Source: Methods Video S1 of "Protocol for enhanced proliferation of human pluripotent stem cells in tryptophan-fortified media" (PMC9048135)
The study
A protocol for culturing human pluripotent stem cells in conventional maintenance medium supplemented with the amino acid L-tryptophan (TRP), with methods for assessing growth and pluripotency. The protocol uses the human induced pluripotent stem cell lines 253G4 and FfI14s04; which line is shown here is not stated.

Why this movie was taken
It belongs to the live-cell imaging step, in which an IncuCyte ZOOM inside a 37°C, 5% CO2 incubator repeatedly images cultures to measure confluence. Left panel, "TRP×1": conventional tryptophan concentration. Right panel, "TRP×16": 16-fold tryptophan concentration. Orange is not a fluorescent marker; it is the area annotated by the instrument's software, used to measure the area covered by cells. Black is area not annotated. Each panel covers 20.03 x 20.03 mm (401.05 mm²); scale bar 4 mm. The printed clock runs from day 0, 0:00 to day 4, 22:00. In the related figure, time zero is the first change to fortified medium, 24 h after seeding; whether the movie clock uses the same zero is not stated.

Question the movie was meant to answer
How does the area covered by cells change over time in each medium, and does it differ between the two?

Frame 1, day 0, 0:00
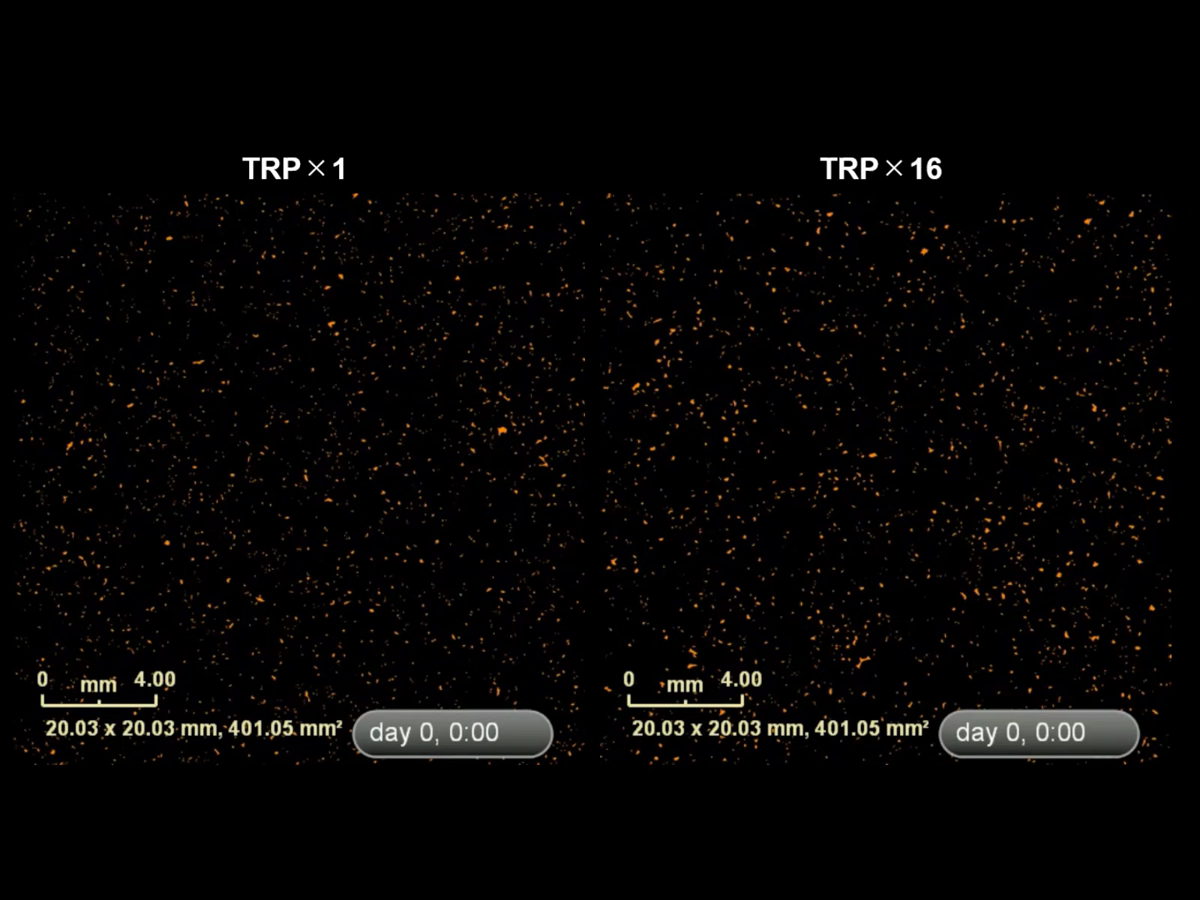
Human induced pluripotent stem cells are at the start of expansion here, sitting as well over a thousand small, separate islands in each well. In both media the software's cell-area mask marks scattered patches, mostly well under 0.1 mm across with a smaller number of larger clumps, and about 99% of the surface is bare. At this scale one mark probably represents a few cells or a small cluster.

These cells normally adhere to matrix through integrins, bind one another through E-cadherin and divide rapidly, so islands widen into epithelial colonies and eventually merge. Tryptophan is an essential amino acid, imported for protein synthesis. In earlier work on human iPSCs, losing IDO, which starts tryptophan breakdown, stopped growth, while extra tryptophan raised confluence, an effect credited to N-formylkynurenine rather than to kynurenine (PMC7878994). The experiment asks whether a 16-fold supply lets colonies cover the dish faster. Covered area reports the combined result of division, spreading, attachment and death, and says nothing directly about pluripotency.

The TRP×16 culture is already more covered, about 1.4% against 1.1%, and it has roughly twice as many islands above 0.08 mm. If the clock starts at the first change to fortified medium, this would probably reflect uneven seeding or attachment rather than tryptophan. Later differences must therefore be judged against this head start.

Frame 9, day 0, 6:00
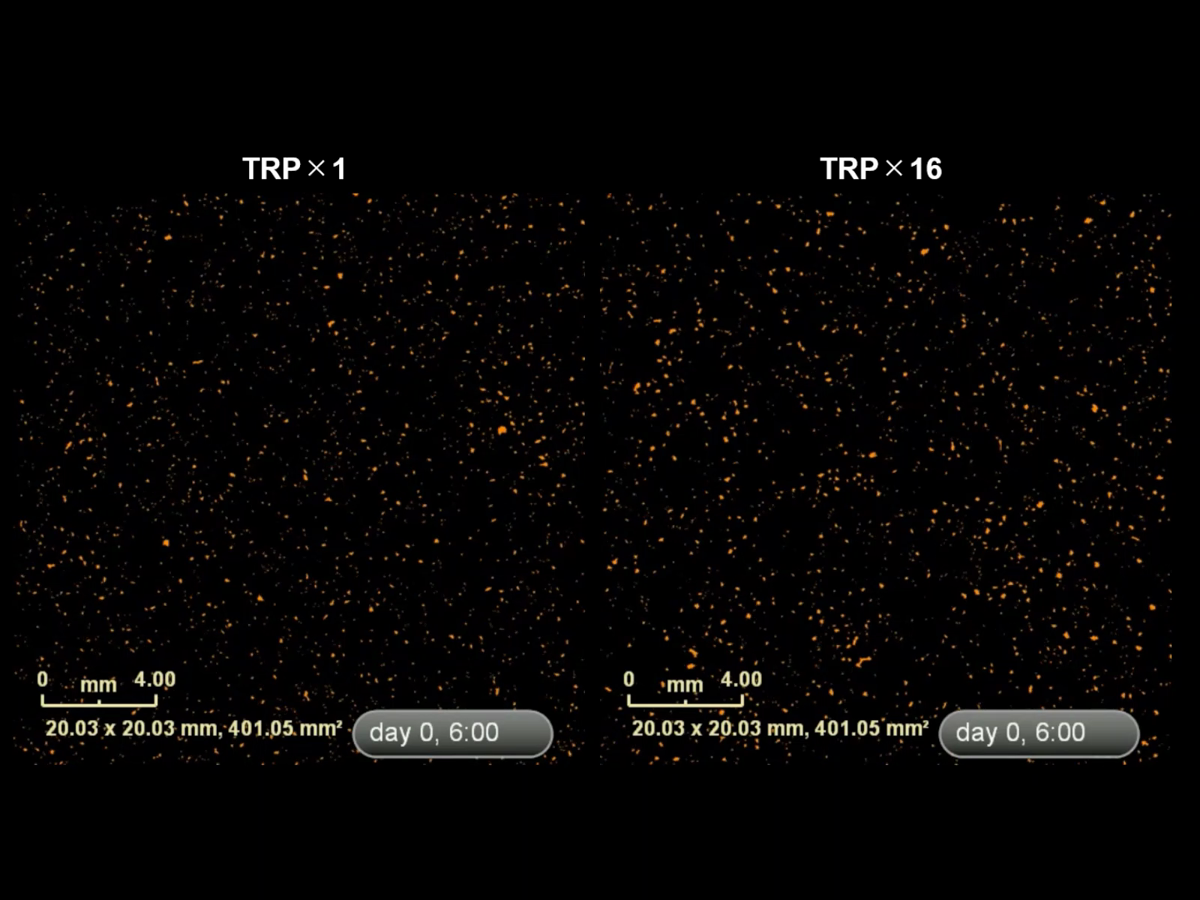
The islands hold their places and round up while covered area rises by about a fifth. Most can be matched one to one across the six hours in both media and only a few close neighbours join, so the cells are firmly attached and the islands are not migrating on any scale visible here. Ragged or elongated patches in both wells have become more compact, most noticeably in TRP×16, and the larger islands are already gaining area.

The shape change probably reflects neighbours tightening E-cadherin contacts and pulling on them with actomyosin. If a ROCK inhibitor was used at seeding and removed at the medium change, returning contractility would produce the same rounding. The gain is about what division would add if cells double in roughly a day, so compaction has not stopped the islands from growing, although it may hide part of their added area.

TRP×16 remains more covered, but it started that way; no tryptophan effect can be separated from that head start yet.

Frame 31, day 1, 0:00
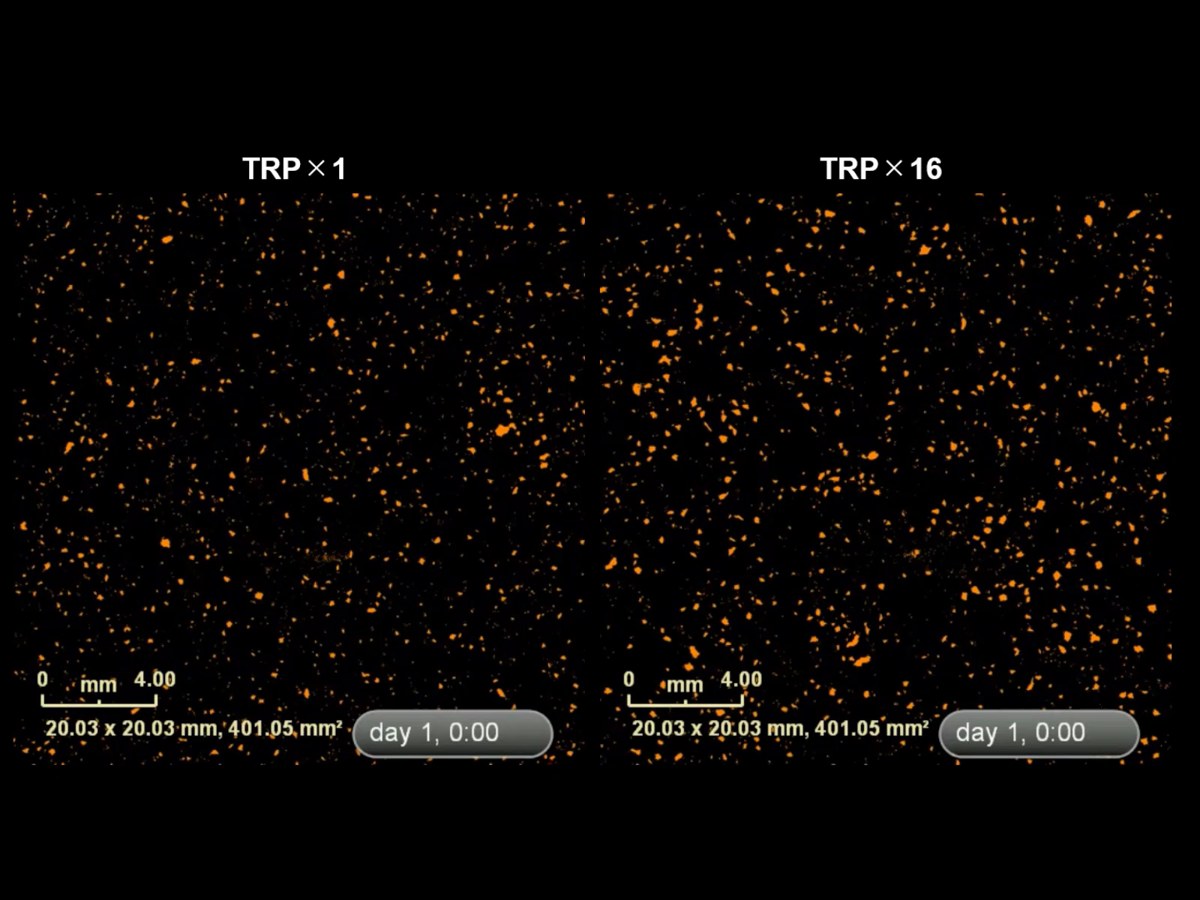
Colonies are now expanding outward from where they attached. In both media the larger islands keep their places and have about doubled in area over these 18 hours, and in TRP×16 a branched clump near the lower edge has filled into a solid patch. Doubling at this pace fits a normal pluripotent cell cycle, so division probably drives most of the gain, with flattening and spreading after the earlier compaction contributing.

Growth is uneven: larger islands widen visibly while the smallest marks, taken together, gain almost nothing. Human pluripotent cells survive and re-enter the cycle better when they touch neighbours (PMC4110749), so tiny groups may lose cells as fast as they gain them, though some of these marks could be debris. The faint granular patch appearing near the centre of both wells is probably loose debris or a detection artefact, not new colonies.

TRP×16 is still more covered, and the absolute gap has widened. Much of that is proportional growth from a larger start, but isolated islands of similar starting size have grown about 2.8-fold in TRP×16 against 2.5-fold in TRP×1 since the clock began. That small difference fits a tryptophan effect, but with one well of each it could equally be a difference between wells.

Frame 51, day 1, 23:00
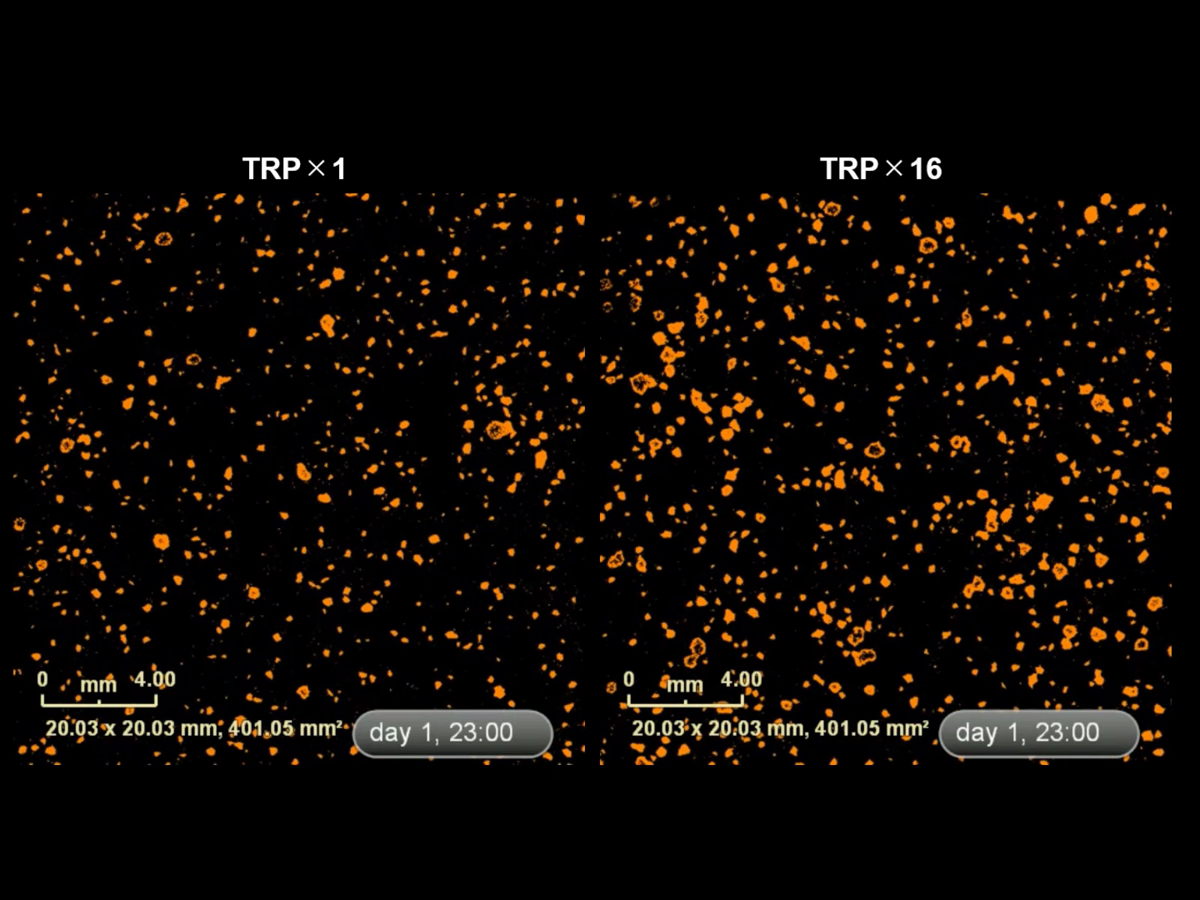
The colonies are still growing where they attached, and in TRP×16 some close neighbours now touch, so growth there is starting to join separate colonies. Most larger islands can be matched to their earlier positions relative to one another and have slightly more than doubled in area, as expected from another round of division at 37°C.

In both media the largest colonies now appear as rings. Their centres have probably not emptied: tightly packed pluripotent cells form a smooth epithelium with little internal contrast, which the software could miss while still marking the textured rim. Central death or detachment is possible but cannot be checked here. If cells remain inside, the mask undercounts the biggest colonies, more so in TRP×16, where rings are commoner.

Many of the tiniest marks vanished in a single step between day 1, 6:00 and 11:00, together with the granular patch near each well's centre. About half of the isolated marks that began near 40 µm were gone afterwards, against one or two percent of those that began at 80 µm or more. Each well's whole pattern also jumped by 0.1 to 0.2 mm in that step, so the plate was probably moved for a medium change that washed away loose debris and dead or weakly attached cells. Some of the tiniest marks had already faded before it, as continuing death of isolated cells would produce.

TRP×16 keeps its lead, but larger starting islands could still explain most of it.

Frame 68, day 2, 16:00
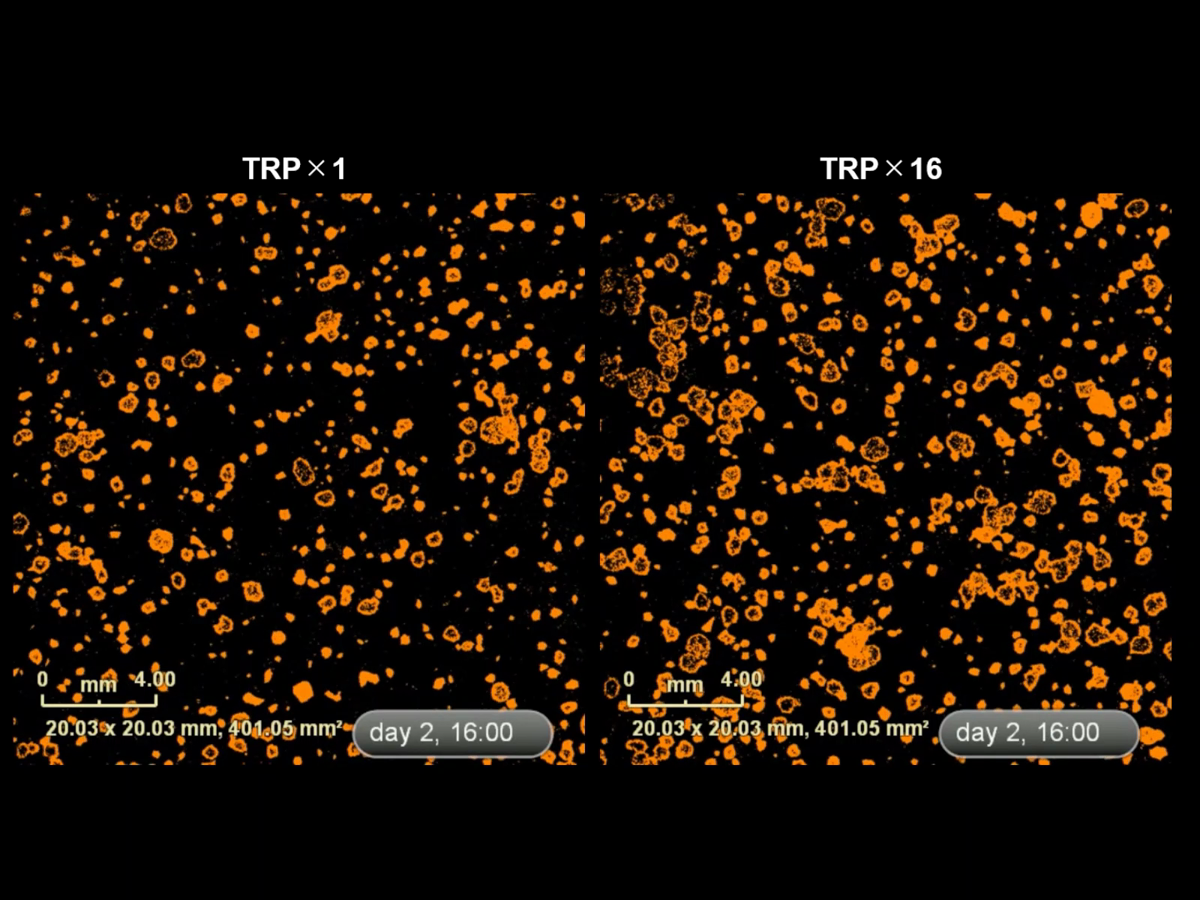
Colonies in both media keep widening in place, and contact between neighbours is now a major feature of TRP×16. Several groups in its lower right part have joined into chains and lobed sheets, while most TRP×1 colonies remain separate, apart from a few clusters. New E-cadherin contacts probably join the fused margins into one epithelium.

This is fast growth: colonies that stayed isolated gained about 2.3-fold in area in 17 hours in both media, whether they began small or large. That is a doubling every 14 hours or so. Division could supply nearly all of it, since a median interdivision time near 15 hours has been measured in other human iPSCs (PMC10878516), and flattening may add the rest. TRP×16 colonies were no faster than TRP×1 colonies of similar size.

Rings and speckled interiors are now common in TRP×1 too, mostly in larger colonies, so the change seems to follow colony size rather than tryptophan. Some TRP×16 interiors became solid within six hours, and the large TRP×1 colony went from ring to solid to speckled. Such switching is too quick for regrowth and supports cells being present but missed.

TRP×16 still leads, but merging and undercounting now make covered area a poorer guide to cell number, and its head start remains unresolved.

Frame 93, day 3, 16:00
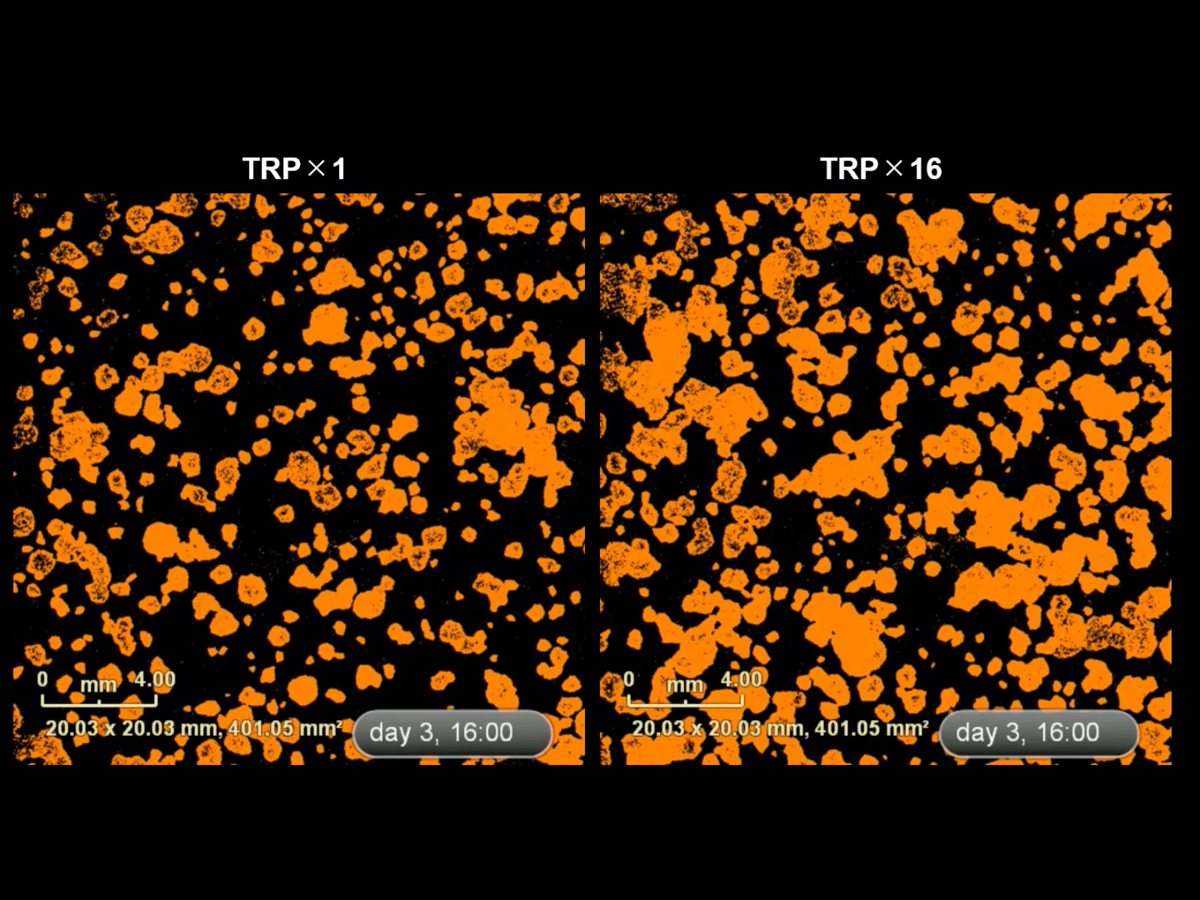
Colony expansion has become sheet formation: in TRP×16, chains that were touching a day ago are now continuous epithelium several millimetres across, and some sheets enclose small gaps of bare dish. TRP×1 is now merging too, most clearly where a cluster on its right side has joined into one large lobed mass, though most of its colonies remain separate. Isolated colonies grew about 2.2-fold in TRP×1 and 2.0-fold in TRP×16 over the day, slower than the day before and close to what division would predict, with no advantage for TRP×16.

Not all the gain is growth. Speckling was greatest around day 2, 22:00, and many interiors filled within the last six hours while outer edges moved little, so the software is probably detecting cells it had missed. Crowding or piling up as inner cells divide could give the stronger texture it needs, but a focus or medium change is possible, and some colonies stay speckled. The faint granular marks have also returned to bare dish near the centre of both wells and are probably not new colonies.

TRP×16 covers clearly more dish, about 45% against 30%. With speckled interiors counted as cells, however, its relative lead has narrowed over the day from about 1.7-fold to 1.5-fold, so growth in this interval gives no sign of a tryptophan effect.

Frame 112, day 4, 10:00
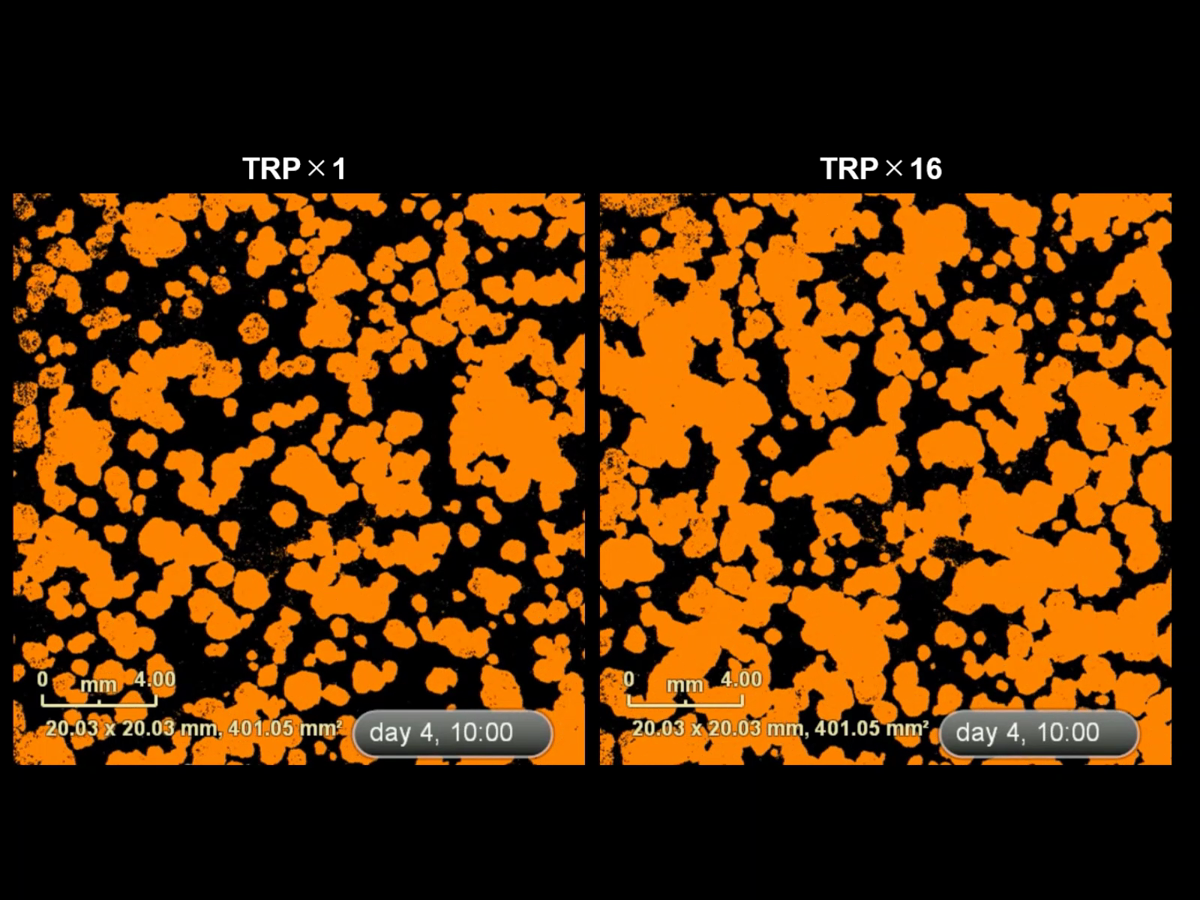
Merging now dominates in both media. In TRP×16 most sheets have joined into a broad epithelial network around irregular bare gaps, while TRP×1 colonies have linked into chains and lobed sheets. The large mass on the TRP×1 right side has widened and now encloses small gaps. New mass from division probably still drives the spread: one isolated TRP×1 colony grew from about 0.75 to 1 mm across in 18 hours, and the colonies that stayed isolated in either medium gained about 1.9-fold, close to one doubling of area.

Interiors filled in most TRP×16 colonies by day 4, 4:00, but many in TRP×1 only in the next six hours. This stagger favours crowding over a shared medium change, although colonies along the left edge of both wells stay speckled, so optics probably matter too.

TRP×1, at about 52% covered, is now roughly as covered and as merged as TRP×16 was 12 hours earlier, a lag the head start could explain. As free margin disappears in TRP×16, continued division should increasingly raise cell density rather than covered area, so the mask may understate its growth.

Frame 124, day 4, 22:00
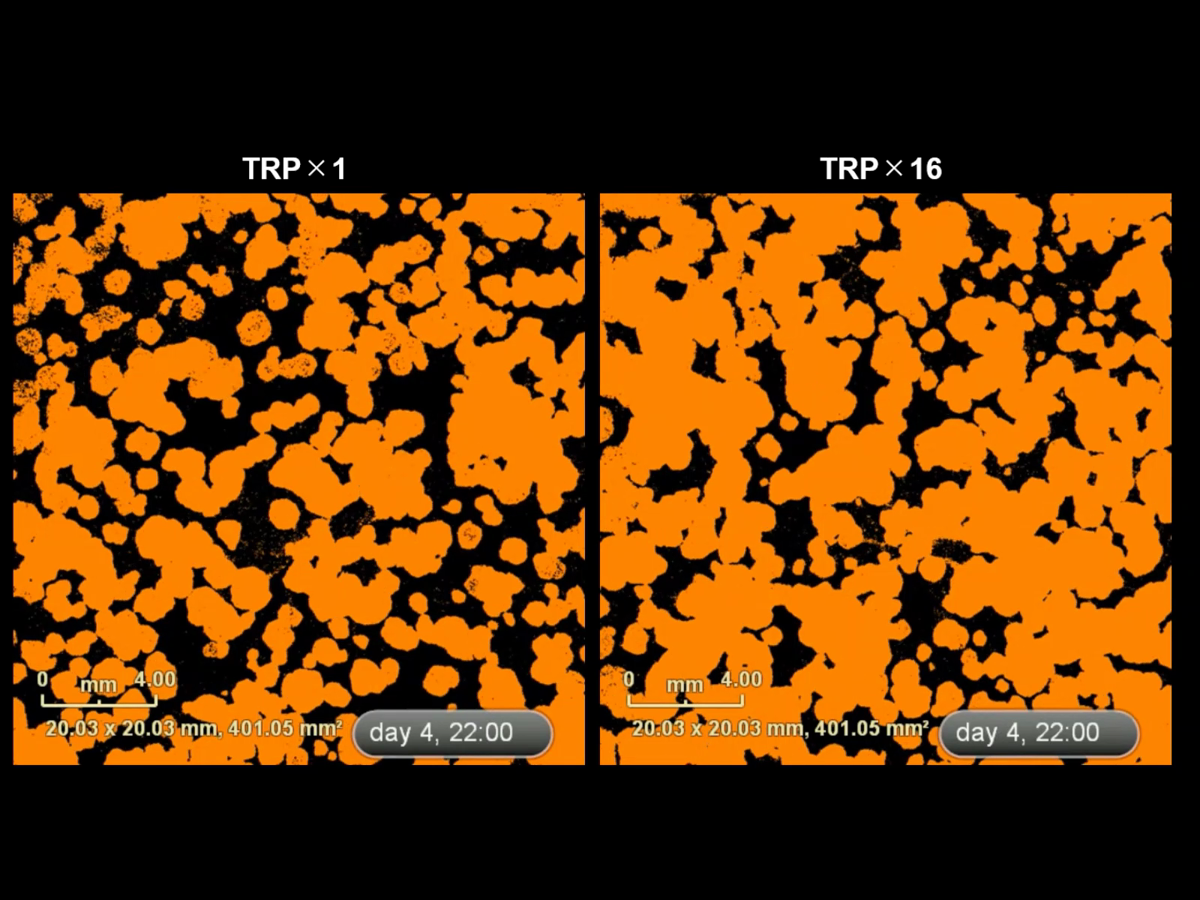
The TRP×16 epithelium now covers about three-quarters of the dish: sheets advance into the remaining gaps, leaving small, pointed pockets of bare dish between rounded colony margins. TRP×1 colonies are also fusing, most clearly near the centre, where neighbours have joined into a broad sheet, and gaps inside the large right-hand mass have shrunk. Division probably keeps supplying cells, with margins spreading wherever dish remains free.

Along the left edge of TRP×16, most speckled colonies filled by day 4, 16:00 with little outward movement, so that gain is mainly detection. In TRP×1, several solid colonies turned speckled, and one switched and recovered within twelve hours. This weakens my crowding explanation: density alone should not reverse so quickly, so optics or shifting cell texture probably contribute.

Covered area rose in both media and stayed higher in TRP×16, ending near 75% against 62%. TRP×1 still trails by about 12 to 14 hours, little changed since the first day. The relative lead has shrunk to about 1.2-fold, partly because TRP×16 is running out of free dish. This pair of cultures therefore cannot separate a tryptophan effect from the head start.

